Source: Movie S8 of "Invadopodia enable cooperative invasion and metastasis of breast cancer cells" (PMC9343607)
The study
The authors mix two isogenic mouse breast cancer cell lines, 4T1 (invasive) and 67NR (non-invasive), in 3D spheroids, embed them in a matrix, and track single cells to study how the two types move and arrange themselves.

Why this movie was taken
It tests the role of the surrounding matrix. The spheroid (1 4T1 cell to 50 67NR cells) is in agarose, to which cells do not adhere, instead of collagen I. One panel, confocal, 10X. Gray/white is mScarlet in the 4T1 cells; the GFP-labelled 67NR cells are present but not shown. Coloured lines are representative tracks of 4T1 cells classed as "edge", meaning they started within 30 µm of the spheroid-matrix interface. The magenta circle appears to mark a tracked cell (not explained in the caption). The clock is hh:mm, 00:00 to 44:00; recording began about 10 h after embedding, with images every 10 or 20 min. Scale bar 100 µm.

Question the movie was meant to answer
How do 4T1 cells that start at the spheroid edge move when the surrounding matrix is non-adhesive?

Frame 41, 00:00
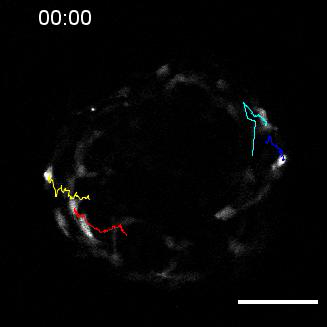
The system is a tumour spheroid about 300 µm across, in which rare invasive 4T1 cells, seen by their mScarlet, sit among a majority of 67NR cells that are present but not shown. The dark space between 4T1 cells is therefore tissue, not cavity. A 4T1 cell normally moves by actin-driven protrusion and actomyosin contraction, gripping either its neighbours or the matrix, the latter through integrins. In other work 4T1 cells carry E-cadherin, while 67NR cells have N-cadherin and no detectable E-cadherin (PMC11391819), so grip between the two types need not be a matched cadherin bond. In collagen I, an edge cell can engage both neighbours and matrix; breast cancer cells such as MCF7 adhere to collagen but not agarose (PMC10875056), which leaves neighbouring cells as the likely main foothold here. The experiment asks whether edge cells stay at that boundary or go elsewhere without matrix adhesion.

About 10 h after embedding, most visible 4T1 cells lie at or near the rim, though the dim centre could partly reflect light lost in dense tissue. Several are stretched along the circumference, probably squeezed between neighbours or against the agarose, while two at opposite margins are compact and bright. None has clearly invaded the gel. The tracks are already drawn in this first frame, so they probably preview later movement: they lead from the edge mostly inward, with jagged reversals, but that movement has yet to be seen.

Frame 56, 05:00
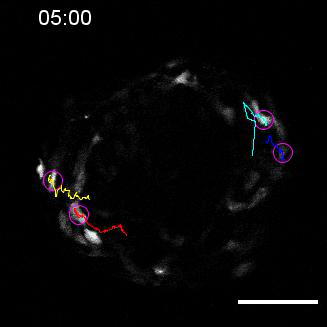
The edge 4T1 cells are active but have barely travelled: over five hours each tracked cell shifts by only about 7-11 µm and is still near the start of its track. This confirms that the drawn paths run ahead of the cells. All four shift mostly along the rim, in the same rotational sense, and no more than about 3 µm inward. The rim as a whole creeps that way by about 2-3°, roughly 6 µm at this radius, so much of the tracked movement is shared. This could be slow collective streaming or a turn of the spheroid in its non-adhesive pocket; the remainder fits cells tugging on neighbours or being jostled by unseen 67NR cells.

Shape changes outpace displacement. The bright cell beside one tracked cell shortens into a teardrop, stretches, then compacts again almost in place, probably actomyosin contraction without net traction.

By 01:40 a second bright cell sits just outside the other tracked cell on that flank; it may be a daughter or have entered the focal plane, as no division is resolved. One rim cell's mScarlet fades, probably as it leaves focus. No cell shows sustained invasion into the agarose.

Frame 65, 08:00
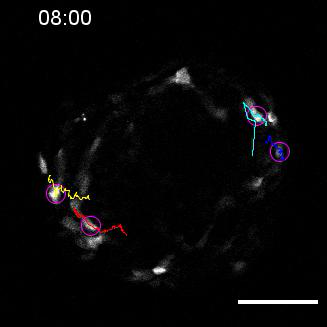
The tracked 4T1 cells now make real but intermittent journeys, mostly along the spheroid rim with only a small inward component. One flank cell moves about 15 µm by 06:40, then stalls as it changes from elongated to compact. Its neighbour does the reverse: it lingers, then advances about 15 µm between 06:40 and 08:00, stretched along its path. The rim still creeps collectively in the same sense, by nearly 2° or about 4 µm, but this is too little, and too steady, to give two adjacent cells such bursts at different times. Each is probably pulling itself along neighbouring cells on top of the shared drift, though local pushing by unseen 67NR cells remains possible. On the opposite side, the cells shift less, about 5-10 µm.

Just ahead of the second cell, the bright teardrop-shaped cell becomes a small ball from about 06:40 to 07:20, then looks broader and dimmer. This could be contraction and respreading, or mitotic rounding, but no daughter pair is resolved. The outermost cell lengthens along the boundary without entering the agarose.

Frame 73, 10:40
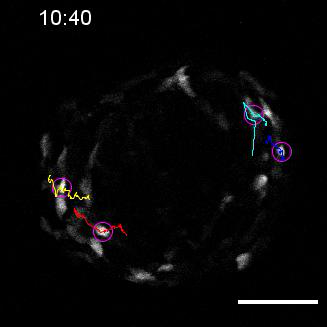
The edge 4T1 cells keep moving in turns, each apparently working its way between its neighbours. The leading flank cell advances steadily, covering about 15-17 µm by 10:40, mostly along the rim with a smaller inward component. It shortens from a spindle to a compact body by 09:00 yet keeps moving, so elongation is not required for progress.

The cell behind it stays put until about 09:40, while its bright mass lengthens. By 10:20 this has resolved into two bodies: the marker settles on the inner-upper one, about 10 µm inward and back along the rim, leaving a dimmer partner behind. This could be a division, but two overlapping cells pulling apart is equally plausible. Their separation cannot come from the slow common creep of the rim, which continues at nearly 2° over this interval in the other sense and probably adds about 4 µm to the leader's advance.

The opposite pair moves only about 3-4 µm. Untracked cells reshape without leaving: one rim cell spreads into a branched form, probably probing between neighbours, and another stretches along the boundary. None enters the agarose.

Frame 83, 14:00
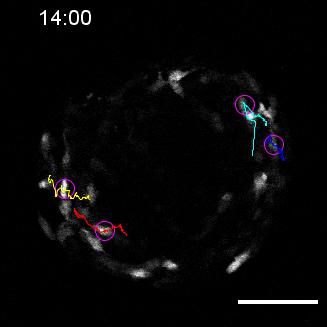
The activity of the tracked 4T1 cells changes: the two flank cells stall, each shifting under about 5 µm, while one of the opposite pair, nearly idle before, creeps about 13 µm along the rim and inward. The common creep of the rim has slowed to about 1° or less, so this alternation supports local, cell-by-cell motility.

The other cell of that pair does not really travel. Its marker shifts about 17 µm, roughly 10 µm of it between 11:20 and 11:40, but the mScarlet body it had marked stays within about 3 µm of its place and brightens by 13:00. The marker has instead gone to the far, dim end of an elongated, curved form. Either one stretched cell is marked at its other end, or the marker has passed to a touching neighbour; sudden release of the cell is not supported.

Untracked rim cells stretch along the boundary: one compact cell becomes a spindle by 11:20, and another rounds, then elongates by 14:00, probably protruding between the agarose and neighbours. A small bright body outside a stalled flank cell peaks at 13:20, then dims; rounding or a focus change could explain it. None invades the agarose.

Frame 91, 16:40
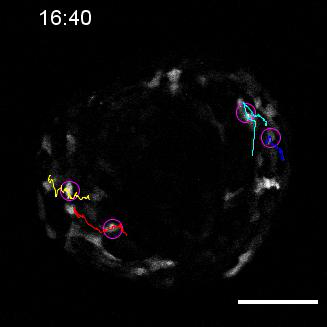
The flank 4T1 cells resume moving while the opposite pair mostly hold their place, as expected if each pulls on its own neighbours. The two flank cells mostly stay put until about 15:40, then turn inward: the leader covers about 10 µm in all and its follower about 7 µm. For the leader this is a turn from its largely rim-following path. Across the spheroid, one rim cell moves about 9 µm further along the rim, though its mScarlet is now faint.

Its partner does not clearly travel. The marker on it slides back about 10 µm in an almost perfectly straight, even line, probably interpolated between two detections, while the bright body beneath shifts only about 4 µm. That bright body and the dimmer one joined to it form a single elongated shape, so the earlier marker jump may have run from one end of a stretched cell to the other, though two touching cells remain possible.

Untracked cells also remodel. The cell beneath the follower compacts by 15:00, a rim spindle extends a thin process along the boundary, and one cell stretches radially from about 15:40, probably by protruding between neighbours. None enters the agarose.

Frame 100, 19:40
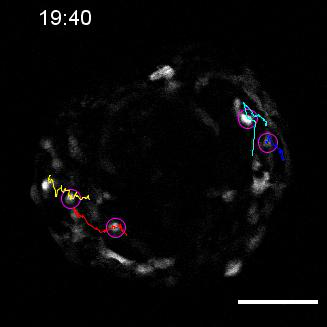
The 4T1 cells now mostly pull in protrusions and compact, and the tracked cells advance only modestly. The follower slides about 10 µm along the rim, more than half of it by 17:20, then creeps, while the leader shifts only about 4 µm. Across the spheroid, the faint rim cell that had been moving up along the rim doubles back about 7 µm. Its partner's bright body becomes rounder and brighter but shifts only about 4-5 µm; its marker glides evenly across to rejoin it, so the larger marker shift is not a journey. A dimmer, curved body stays attached behind it: two touching cells, or one cell with an unretracted tail, would look similar.

Below this pair, an untracked branched cell reshapes its prongs within an hour or so, then draws into a broader body by 19:40. A long rim spindle shortens to a compact body after 18:40. Probably actomyosin retracts extensions that won too little grip between neighbours or against agarose. None invades the gel.

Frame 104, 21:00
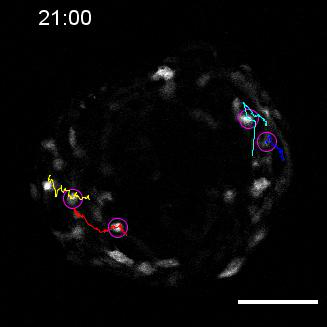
The tracked 4T1 cells are mostly paused: each ends within about 2 µm of where it began, so none makes a clear journey. Their neighbours still change shape, so the pause is not a general shutdown of the cytoskeleton. Probably the cells extend and contract without enough lasting grip on adjacent cells to move their bodies, though crowding by unseen 67NR cells could also hold them in place.

A compact untracked rim cell lengthens into a tapered spindle by 20:20 and keeps that shape, aligned with the boundary. This probably reflects protrusion or squeezing between neighbours and the non-adhesive agarose. The branched cell below the opposite pair does the reverse: it loses its notch by 20:00 and compacts further by 21:00, probably by retracting its prongs. The dim body behind the bright tracked cell stays beside it without a widening gap, so two cells and one stretched cell both remain possible. No cell enters the gel.

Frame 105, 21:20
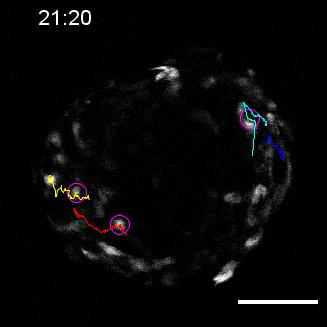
The 4T1 cells appear turned as a body by about 3-4° in this single 20-minute step, but this is most likely an interruption of the recording rather than the spheroid moving itself. Cells on the upper rim shift toward the opposite pair, cells on that flank move down, those on the lower rim move back toward the first flank, and that flank's cells move up; inner tissue turns with the rim. The outer cells shift about 7-15 µm and the leader, nearer the centre, only about 5 µm. At the same moment the background level rises and some 4T1 cells appear or vanish at once, as after a change of focal plane. A second agarose spheroid in the study, filmed on the same clock (Movie S9), jumps by an even larger angle in the same step, which two separate tissues would not do together through their own forces.

The sample was therefore probably disturbed or refocused, and weak anchorage in agarose may have let the spheroids roll in their pockets. The tracked cells' shifts here are transport, not migration, and the real gap in time may differ from the clock.

The uppermost cell shows thin prongs. The dim tracked rim cell loses its marker here, probably because the imaged plane changed; its death is not shown.

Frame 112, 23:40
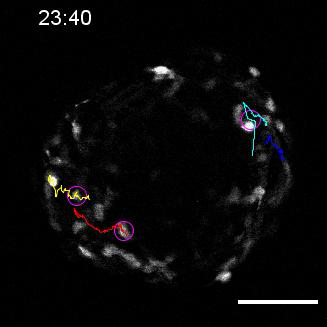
After the jump at 21:20 the rim cells show no further common shift, which fits an imposed displacement that then stopped, not sustained collective rotation. Local motility goes on. The leader creeps about 9 µm in small steps, mostly along the rim direction and slightly back toward the boundary, while the follower moves about 4 µm and the remaining tracked cell across the spheroid barely moves. That difference suggests the leader is pulling on, or being pushed by, its own neighbours.

The nearly stationary tracked cell's mScarlet gathers into a compact, bright inner end beside a dim curved body. This fits contraction with a trailing part, but a second cell remains possible; the marker lies between the two, so it is a poor guide to either.

Untracked cells remodel: the uppermost one draws its prongs into a flatter body along the boundary, and one on the opposite flank sends a short spike along the rim by 22:00, largely lost by 23:40. A further rim body brightens from 22:00, but no division is resolved. None enters the gel.

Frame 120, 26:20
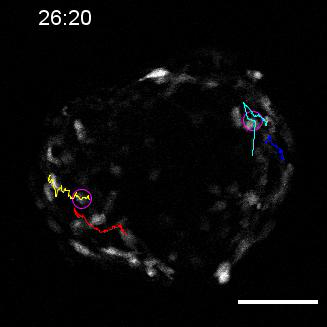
The two flank 4T1 cells move again but part ways in depth. The follower creeps about 7 µm, mostly inward, most of it after 24:40. The leader barely moves until about 25:00, then shifts about 6 µm along the rim and a little back toward the boundary before its marker ends after 26:00, so its inward trend has reversed; a dim elongated body remains nearby, and the end of tracking does not show death. Pulling on neighbouring cells would explain both, although displacement by unseen 67NR cells would look similar. The rim as a whole does not turn in this interval, so the movements are local.

Across the spheroid, the tracked cell's bright body dims sharply between 25:20 and 26:00 while the curved body beside it stays similar. This favours two cells over one contracting cell with a trailing part; the bright one may be spreading or leaving focus.

Untracked cells keep remodelling: the uppermost cell extends a tapered prong along the agarose, while a branched cell on the opposite flank loses its prongs, probably through actomyosin retraction. None invades the gel.

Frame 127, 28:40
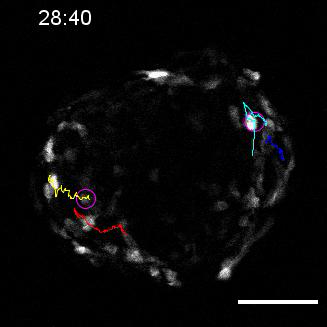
The tracked follower continues its slow inward creep, about 5 µm, mostly before 27:20, while an untracked 4T1 cell just below it shifts roughly 10 µm the other way, toward the rim, changing from oval to angular. Opposite movements this close together argue against a whole-spheroid turn and fit local pulling or rearrangement among neighbours, including unseen 67NR cells.

The tracked cell across the spheroid moves only about 3 µm, but the bright body at its marker returns, compact and intense by 28:00, while the curved neighbour stays dim. The earlier dimming therefore was not lasting loss of that cell; it probably spread and contracted again, or left and re-entered focus. This again favours two cells. Mitotic rounding is possible, but no division is seen.

On the lower rim, a long spindle resolves by 28:00 into a dim body and a bright compact one, either overlapping cells separating or a division. On the flank, an inner cell arches toward the rim, probably by protruding between neighbours. None invades the agarose.

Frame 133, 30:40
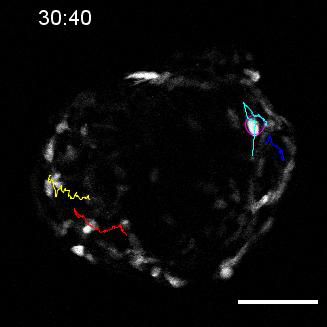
The edge 4T1 cells keep changing places locally, and the clearest traveller is now an untracked cell at the boundary itself. The uppermost cell slides about 15 µm along the agarose, with one of its largest advances in the last 20 minutes, led by a forked, pronged front. Without integrin grip on agarose it probably pulls along adjacent cells, though confinement could also help propulsion. Cells elsewhere on the rim show no matching turn, so this is the cell's own movement.

The remaining tracked cell stays compact and moves about 6 µm, partly inward, mostly late. The follower creeps inward by 5 µm or less before its marker ends after 30:20; its mScarlet was already very faint, so loss of detection is likelier than shown death. Below it, the angular cell compacts and continues about 9 µm toward the rim.

The flank arch I called one protruding cell separates into two bodies by 29:40, so it was probably two touching cells, although loss of a bridge within one cell is possible. None invades the gel.

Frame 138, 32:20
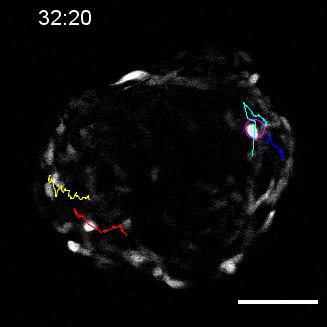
The uppermost 4T1 cell keeps travelling along the agarose, while another untracked rim cell on the lower flank moves roughly 8 µm toward the same side from the other direction. Their opposite senses around the rim rule out a simple whole-spheroid turn. The uppermost cell advances about 16 µm, faster before 31:40, and its forked front merges into a smooth, tapered crescent that follows the boundary. Probably it pulls along neighbouring cells while the agarose guides it without giving grip; crawling over 67NR cells would look the same.

The remaining tracked cell creeps only about 4-5 µm along its path and stays compact. It has now been compact for over four hours without a visible division, which makes mitotic rounding less likely.

On the lower rim, the long process beside a bright body shortens, leaving a separate brighter spindle by 31:40. This favours retraction between two cells over division, although part may have left focus. None enters the gel.

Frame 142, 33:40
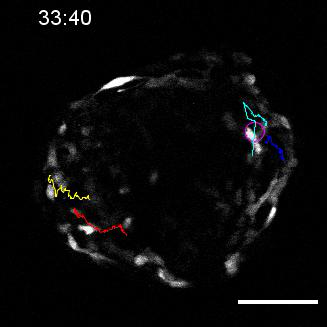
The uppermost 4T1 cell speeds up, gliding about 20 µm along the agarose in 80 minutes as its crescent straightens into a tapered spindle with a fine leading tip. Flank cells near its path barely shift, so this is its own movement. Probably it pulls along neighbouring cells while the wall keeps it on the boundary.

The tracked cell ends its compact phase: it stays oval until 33:00, lengthens by 33:20, and shows two bright lobes joined by a dimmer neck at 33:40. The new lobe points along the track still ahead, so the cell may be squeezing forward between neighbours. Division would also fit this fast split, which reopens the mitotic reading I had downweighted, although such long compaction would be unusual. A second cell entering focus cannot be excluded.

On the lower flank, a compact rim cell and its dim tail become a long, thin form along the boundary, probably one cell spreading. None enters the gel.

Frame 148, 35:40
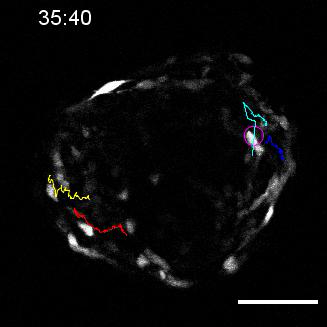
The uppermost 4T1 cell keeps gliding along the agarose but at about half its earlier pace, roughly 14 µm in two hours. Its fine front tip reaches forward by about 34:20 while the body barely moves; most of the body's advance comes after 34:40. This extend-then-follow sequence fits active protrusion and rear contraction with grip on neighbours, rather than passive sliding.

The tracked cell creeps about 4-5 µm along its path. Its two lobes stay joined and draw slightly closer as the rear lobe moves forward, which favours one cell squeezing ahead over a division with separating daughters. Touching cells, or daughters still side by side, remain possible.

On the opposite flank, a small rim cell fades by about 35:00, probably leaving focus, while a deeper cell brightens. Across from it, the forked rim cell stretches a process inward, probably between neighbours. Movements differ around the rim, so the spheroid is not turning as a whole, and none enters the gel.

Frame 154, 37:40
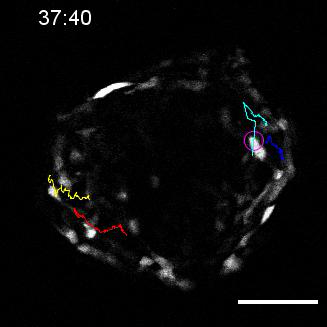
A lower-flank pair of 4T1 bodies now pulls apart along the agarose boundary. The long rim form narrows behind its bright head from about 36:20, and by 37:20 a dark gap separates a compact body from a dimmer, elongated one. This seems to be the form I called one spreading cell at 33:40; two overlapping cells now look more likely, though a division or a bridge leaving focus could also leave this gap.

The tracked cell advances about 7-8 µm along its path. Its rear lobe closes up on the front one without separating, as expected if the front holds between neighbours while contraction brings up the rear, although two touching cells are still possible.

The uppermost cell stops gliding: its front reaches about 6 µm further along the boundary by 36:40, then draws back about 10 µm, and its body slides back with it, leaving it about 3 µm behind where it was at 35:40. The new front probably failed to hold. A cell just inside the separating pair briefly forks, then compacts, probably retracting a protrusion. None enters the gel.

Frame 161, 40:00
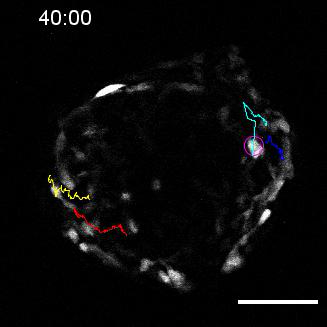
The tracked 4T1 cell finishes drawing its rear up to its front. Its leading end barely moves while the two lobes merge and the cell shortens from about 32 to 24 µm, much of it by 38:40, so the body's centre shifts only about 2-3 µm although its marker runs further along the path. No daughters separate, which strengthens the reading of one cell squeezing forward by contraction, with its front probably held by neighbours; two touching cells closing up would look similar.

On the lower flank, the gap between the compact body and its elongated neighbour persists. The neighbour now stretches further along the boundary, with a bright head facing the gap, a dim middle and a second bright patch behind. It may be one long cell, or two joined end to end; its separation from the compact body is at least stable over these hours.

On the lower rim, a branched mass resolves by 39:20 into two side-by-side bodies, either overlapping cells parting or a division; no clear rounding preceded it. The uppermost cell stays nearly in place and shortens, mainly by retracting its tail. None enters the gel.

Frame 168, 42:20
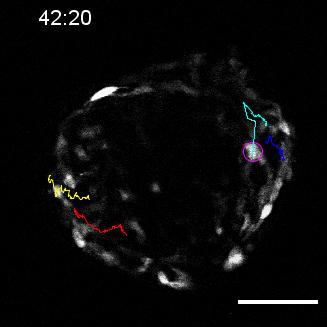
The 4T1 cells on the lower flank make contact again. The gap between the compact body and the bright head of its elongated neighbour stays dark until about 41:00, then closes: they touch by 41:20 and form one elongated mass along the rim by 41:40. The neighbour's dim middle remains, while the patch behind it brightens into a spindle. The head may have been drawn onto the compact cell, or one cell may have been pulled against another as it contracted; fusion is not shown.

The tracked cell advances only about 4-5 µm along its path, mostly by 41:20, then nearly pauses in that direction as its body shifts back from the rim side. It stays fairly compact apart from a short tail, so it travels without marked stretching. The rim as a whole hardly turns, so these are local movements.

On the lower rim, a dark space opens between the paired bodies from 41:20, and they curve around it, perhaps enclosing an unseen 67NR cell. The uppermost cell resumes gliding, about 8 µm, mostly after 41:20, leaving a thin strand toward the cell behind. None enters the gel.

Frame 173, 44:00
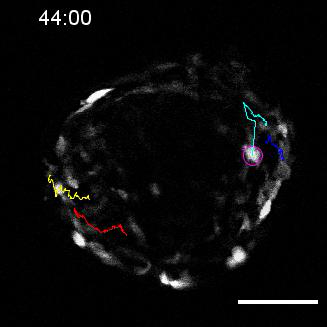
The 4T1 cells stay motile to the end, still moving past their neighbours without entering the agarose. The tracked cell's body now shifts only about 2-3 µm and remains compact. The uppermost cell glides about 12 µm along the boundary behind a thin, lengthening front. The strand behind it parts, leaving a dim process from the next cell beneath its tail, so it probably released or slid past that neighbour. A lower-rim cell on the first flank moves slightly the opposite way around the rim, so the spheroid is not simply turning.

Beside that cell, a branched body thins into a curved shell around a dark space, probably wrapping unseen 67NR tissue. The lower-rim pair's ring opens inward by about 43:20, leaving a cup whose two bodies touch.

Over 44 hours, both flank tracks end well inside the spheroid. Edge 4T1 cells can therefore leave the rim inward or travel along it without matrix grip, probably using neighbours as footholds; this movie alone cannot show how collagen would change that.

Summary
In agarose, the 4T1 cells have no integrin ligand in the surrounding gel, so 67NR and other 4T1 neighbours are their likely foothold. They moved in bouts, extending, contracting and often reversing, at roughly 1-3 µm/h net. Until 05:00 the tracked cells barely travelled, and mostly shared a slow creep of the whole rim. The two flank cells then moved along the rim and inward; the leader turned back toward the boundary after 21:20, and their tracks ended after 26:00 and 30:20. Across the spheroid, one cell's track ended after 21:00 with a short inward shift. The other's marker jumped and slid back between 11:20 and 18:40 while its body hardly moved; the body then crept inward, lengthening into two lobes at 33:40 and compacting by 40:00. The turn of 3-4° at 21:20 is most likely a disturbance of the recording, since another spheroid jumps in the same step. Neighbours often moved in different directions, which implies local motility, though pushing by unseen 67NR cells cannot be excluded. Untracked cells remained at the rim, one gliding along the agarose from about 26:20 to the end, with a stall from 36:40 to 41:20. No cell visibly invaded the gel.

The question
Without matrix adhesion, the tracked edge cells did not stay where they began: all four ended deeper, by very roughly 10-50 µm, after slow, jagged paths with stretches along the rim. The starting positions at 00:00, the flank cells at 16:40 and 26:20, and the last tracked cell at 33:40 and 44:00 show this. The movie answers the question partly. It shows that edge cells can move inward and do not need matrix grip to move. It does not show that most do: the tracks are selected. In the all-track version of this spheroid (Movie S7), about a third of some 30 edge-starting markers followed for at least 10 h went more than 10 µm inward, none went as far outward, and the median change was only about 4 µm. One optical plane misses vertical movement, and without collagen here the matrix effect cannot be judged.

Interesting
1. The uppermost cell glided about 80 µm along the agarose (26:20-44:00), faster than the inward movers. A non-adhesive wall may guide cells that grip neighbours; strongly compressed cells can also stick without integrins (PMC12462985). The movement is clear, the mechanism a guess. 4T1 cells have E-cadherin but 67NR cells have N-cadherin instead (PMC11391819), so imaging 67NR cells while depleting each cadherin, or inhibiting Arp2/3 or ROCK, would test what they hold.

2. Before 21:00 the rim crept in one sense by about 8° in all, some 20 µm, fastest in the first 11 hours. Another agarose spheroid (Movie S9) turned only about 1° in that time, so a shared stage movement is unlikely. It could be collective streaming of rim cells or slow rolling of an unanchored spheroid. I am fairly sure of the creep, not its cause. Beads in the agarose and registration on the 67NR signal would separate these and correct the tracks.

3. The last tracked cell became two-lobed at 33:40, then brought its rear forward and compacted by 40:00. This could be a cell body or nucleus squeezing between neighbours. I am only moderately confident, since division or two touching cells could look similar, and Movie S7 places two markers on this mass. Nuclear and membrane markers, with myosin inhibition, would distinguish these.

